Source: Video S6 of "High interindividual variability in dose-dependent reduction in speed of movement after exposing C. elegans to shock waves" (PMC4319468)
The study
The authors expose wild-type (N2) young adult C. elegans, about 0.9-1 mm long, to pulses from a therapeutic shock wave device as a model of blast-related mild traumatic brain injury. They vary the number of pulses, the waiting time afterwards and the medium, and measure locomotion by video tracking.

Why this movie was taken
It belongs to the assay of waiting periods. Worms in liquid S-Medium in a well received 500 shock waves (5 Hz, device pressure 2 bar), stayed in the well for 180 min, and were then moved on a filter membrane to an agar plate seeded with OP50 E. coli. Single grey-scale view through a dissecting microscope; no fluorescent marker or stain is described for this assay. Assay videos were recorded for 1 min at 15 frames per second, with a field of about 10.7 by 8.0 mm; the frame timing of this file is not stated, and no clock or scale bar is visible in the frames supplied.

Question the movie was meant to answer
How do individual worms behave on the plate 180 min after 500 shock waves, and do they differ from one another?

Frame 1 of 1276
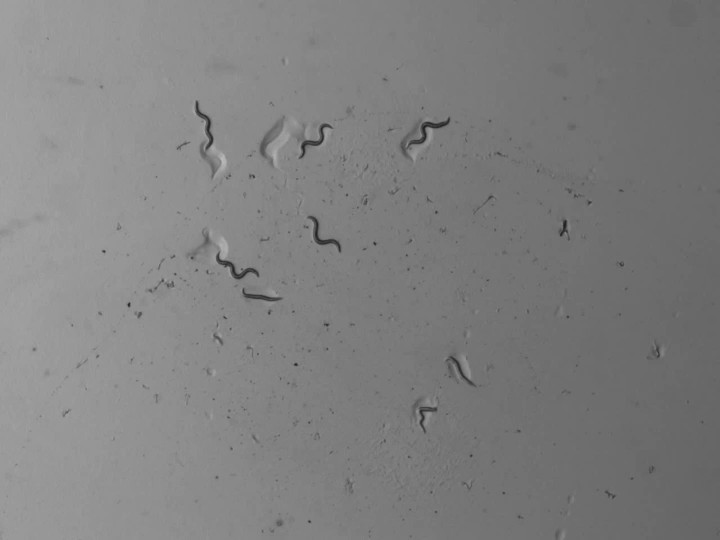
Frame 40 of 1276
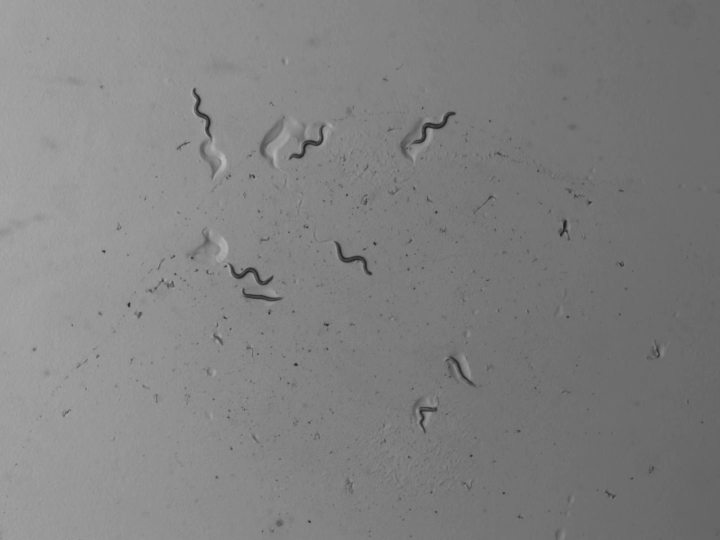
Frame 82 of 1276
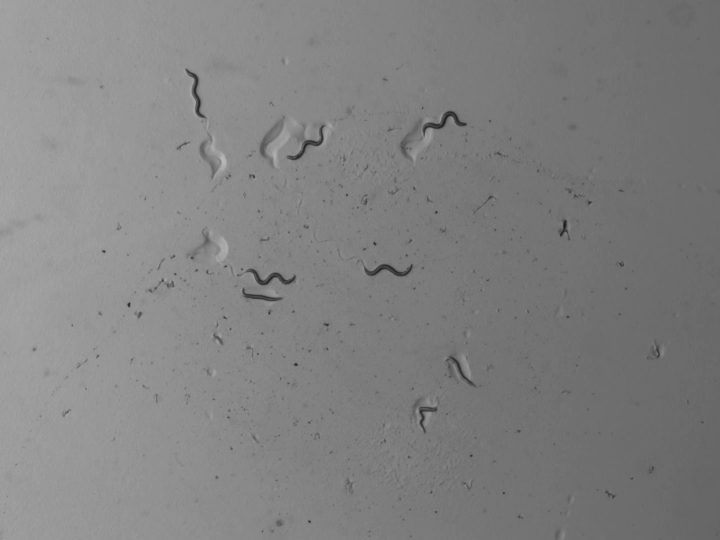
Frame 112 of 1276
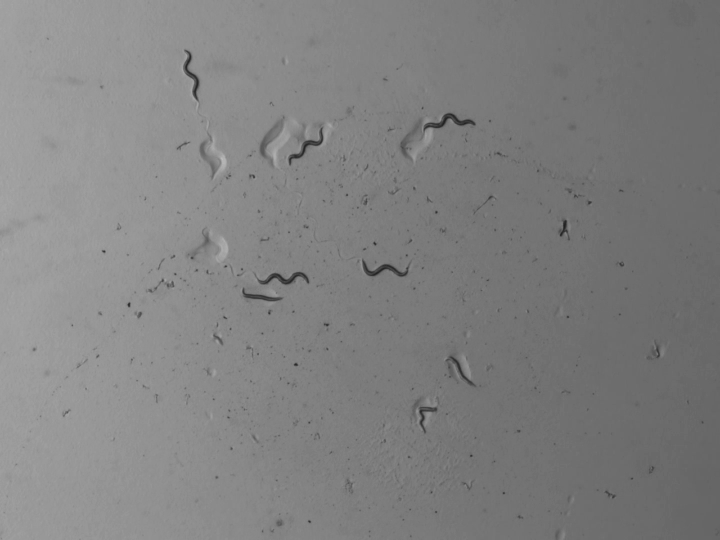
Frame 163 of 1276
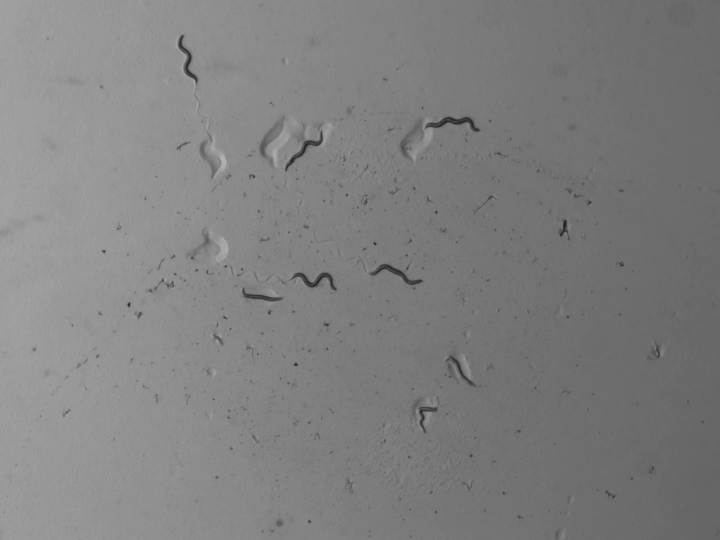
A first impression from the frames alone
Some immobility could be stress-induced sleep rather than paralysis. Seen: one still worm holds an almost straight body with a single hook at one end. Three active worms fall into long low-drive periods after crawling, and the stalled one lies unusually straight from about 802. Established knowledge: C. elegans enters a quiescent state, driven by the ALA neuron and EGF signalling, after damaging cellular stress such as heat or UV, and sleeping worms adopt relaxed, low-curvature, sometimes hockey-stick-like postures. Inference: shock waves could trigger this program, making low mobility partly a regulated and reversible response. This predicts arousal by touch and loss of quiescence without ALA. The short length of the still worms, and the persistent head movements in the slow ones, count against a pure sleep explanation.

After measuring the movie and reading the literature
Still worms: no evidence they are asleep
Three hours after shock waves three worms lie completely still and one crawler stalls, but still, straight worms are already common when no recovery time is given and the slow worms keep moving, so this movie gives no real support for sleep, although it contains no test that could rule sleep out.

No test that separates sleep from paralysis (touch, pumping, viability, long follow-up, ALA or RIS mutants) is in this movie, and none can be made from it. What follows is only how well the pixels fit each reading.

Seen: 3 of 8 worms never move. The hooked one shifts at most 16 um over the file, the others 13 and 6, with no drift or repeated frames. One is kinked at a right angle and all three are short. One crawler stalls and straightens near frame 800. The first reader's 'three' is too many: one was slow from the start and sped up again, another started slow and declined. These three slow worms are whole-body still in at most 6% of late frames, with longest bouts of 0, 6 and 15 frames.

With no recovery time, 17 of 19 tracked objects are already still to within 15 um and 16 of 19 are nearly straight. One has a straight body and a single hooked end, milder than here. Figure 3 shows paralysis falling steadily from about 0.92 to 0.41 in 180 min. A slow, damage-induced sleep is therefore not needed to explain the immobility. High-power ultrasound also leaves worms immediately straight and paralysed. The hockey-stick posture is typical of larval lethargus, so it is a weak marker in adults.

Against my reading: the hooked still worm is much shorter than the time-zero worms, so it is not simply one of them left over; damage or death fits better. A short, near-motionless worm and a worm staying in place also occur without shocks. A rapid mechanosensory quiescence is known for fungal trapping (abstract), which the time-zero movie cannot exclude. The short-lag stillness score missed a slowly moving Video5 worm, so I rely on displacement. The stalled worm's straightening is what relaxation would look like, but it is one worm, lying across debris.

The nearest paper opened asks the same question for indole: paralysis independent of ALA and RIS, then RIS-dependent sleep. The proposed ALA test alone would thus not be enough; an RIS-defective strain is needed. What is left as new is only an untested proposal. The immobility, recovery and spread are the source paper's own results.

I put unrecovered paralysis, damage or death in the three still worms, with awake but weak or pausing slow worms, at about 75%.

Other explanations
Probabilities are for a contribution and may overlap.
1. Stress-induced sleep as the main cause of S1-S3: ~5%. For: wounding and other damage cause it (stated in PMC12371477); 3 h have passed. Against: 17 of 19 objects already still with no recovery, falling time course, short or kinked bodies. Untested: arousal, pumping, ALA/RIS.
2. Rapid mechanosensory quiescence from the shocks themselves: ~5%. For: a rapid ALA/RIS program exists for fungal trapping (abstract only). Against: no direct evidence here; intense ultrasound gives immediate straight paralysis. The time-zero movie cannot separate the two.
3. Sleep-like or post-response quiescence in worm E (1 worm): ~8%. For: stressed worms freeze for tens of seconds after a stimulus (PMC7057961), E straightens. Against: that state is whole-body stillness with head movement suppressed; E is still in 6% of late frames, longest bout 15 frames.
4. Pausing or dwelling on food or at an obstacle, for E and C: ~35%. For: lawn present; E stops across a patch of debris; an unshocked worm stays in place with its end moving from 521 to 1043. Against: E's low curvature is unusual for dwelling; tracked unshocked movers run at 43-209 um per 18 frames.
5. Handling damage or carcasses unrelated to shock, for S1-S3: ~25%. For: the short, near-motionless worm in Video4, displaced at most 11 um with a small shape change. Against: Figure 3 control paralysis is about 0-0.07.
6. Repeated frames or drift: excluded by a check.

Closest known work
Nearest opened: PMC12371477: acute indole paralysis is not ALA/RIS-dependent, and RIS-dependent, ALA-independent recovery sleep follows. Same: asks 'paralysis or stress-induced sleep?'. Differs: chemical insult, with genetics. What would be new, and is not shown here, is only the same test after shock waves.
PMC7057961 (passages): stress raises freezing after a mild stimulus; needs ALA and RIS; head movement suppressed. Same: move then stop. Differs: whole-body stillness; UV or EGF.
PMC6726767 (passages): intense ultrasound makes worms immediately, temporarily paralysed and straight; no sleep reading in passages returned.
PMC12776109 (passages): radial shock waves give immediate motor impairment and recovery; notes severe paralysis and partial recovery after well-plate exposure; attributes the early phase to direct mechanical disturbance.
PMC6043530 (passages): shock waves shorten lifespan with early damage; likens the response to loss of consciousness.
PMC4099128 (passages): hockey-stick posture is distinctive of larval lethargus, yet not its commonest posture; poor marker in an adult.
PMC5241116 (passages): stress-induced sleep measured by image subtraction over hours.
Abstract only: PMC12205622 (fungal trapping, rapid ALA/RIS quiescence) and PMC7252264 (head, body and pumping stop in stress-induced sleep), checks.

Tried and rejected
Micro-movement inside S1-S3: temporal standard deviation is above background along body edges and at tips, and somewhat higher than on the debris before a worm passes it (99th percentile 1.2-2.5 against 1.6; early S1 is contaminated by a passing worm). I read it as jitter and compression, but weak life signs are not excluded. First tracking of the comparison movies returned no output; repeated at every 6th frame. Many 'still' tracks in Video4 are agar marks, dirt or shadow, so no paralysed fraction was computed. The Video4 worm that stays in place was tracked together with a furrow shadow (area 577), so its small displacement is biased low and I rely on a check instead. Worm A was lost after frame 4; it crawls out of the top of the field. Speeds are not in um/s because the frame rate is unknown (1276 frames against 900 expected). Scale assumes the full 10.7 mm field; the Video5 scale was assumed the same.

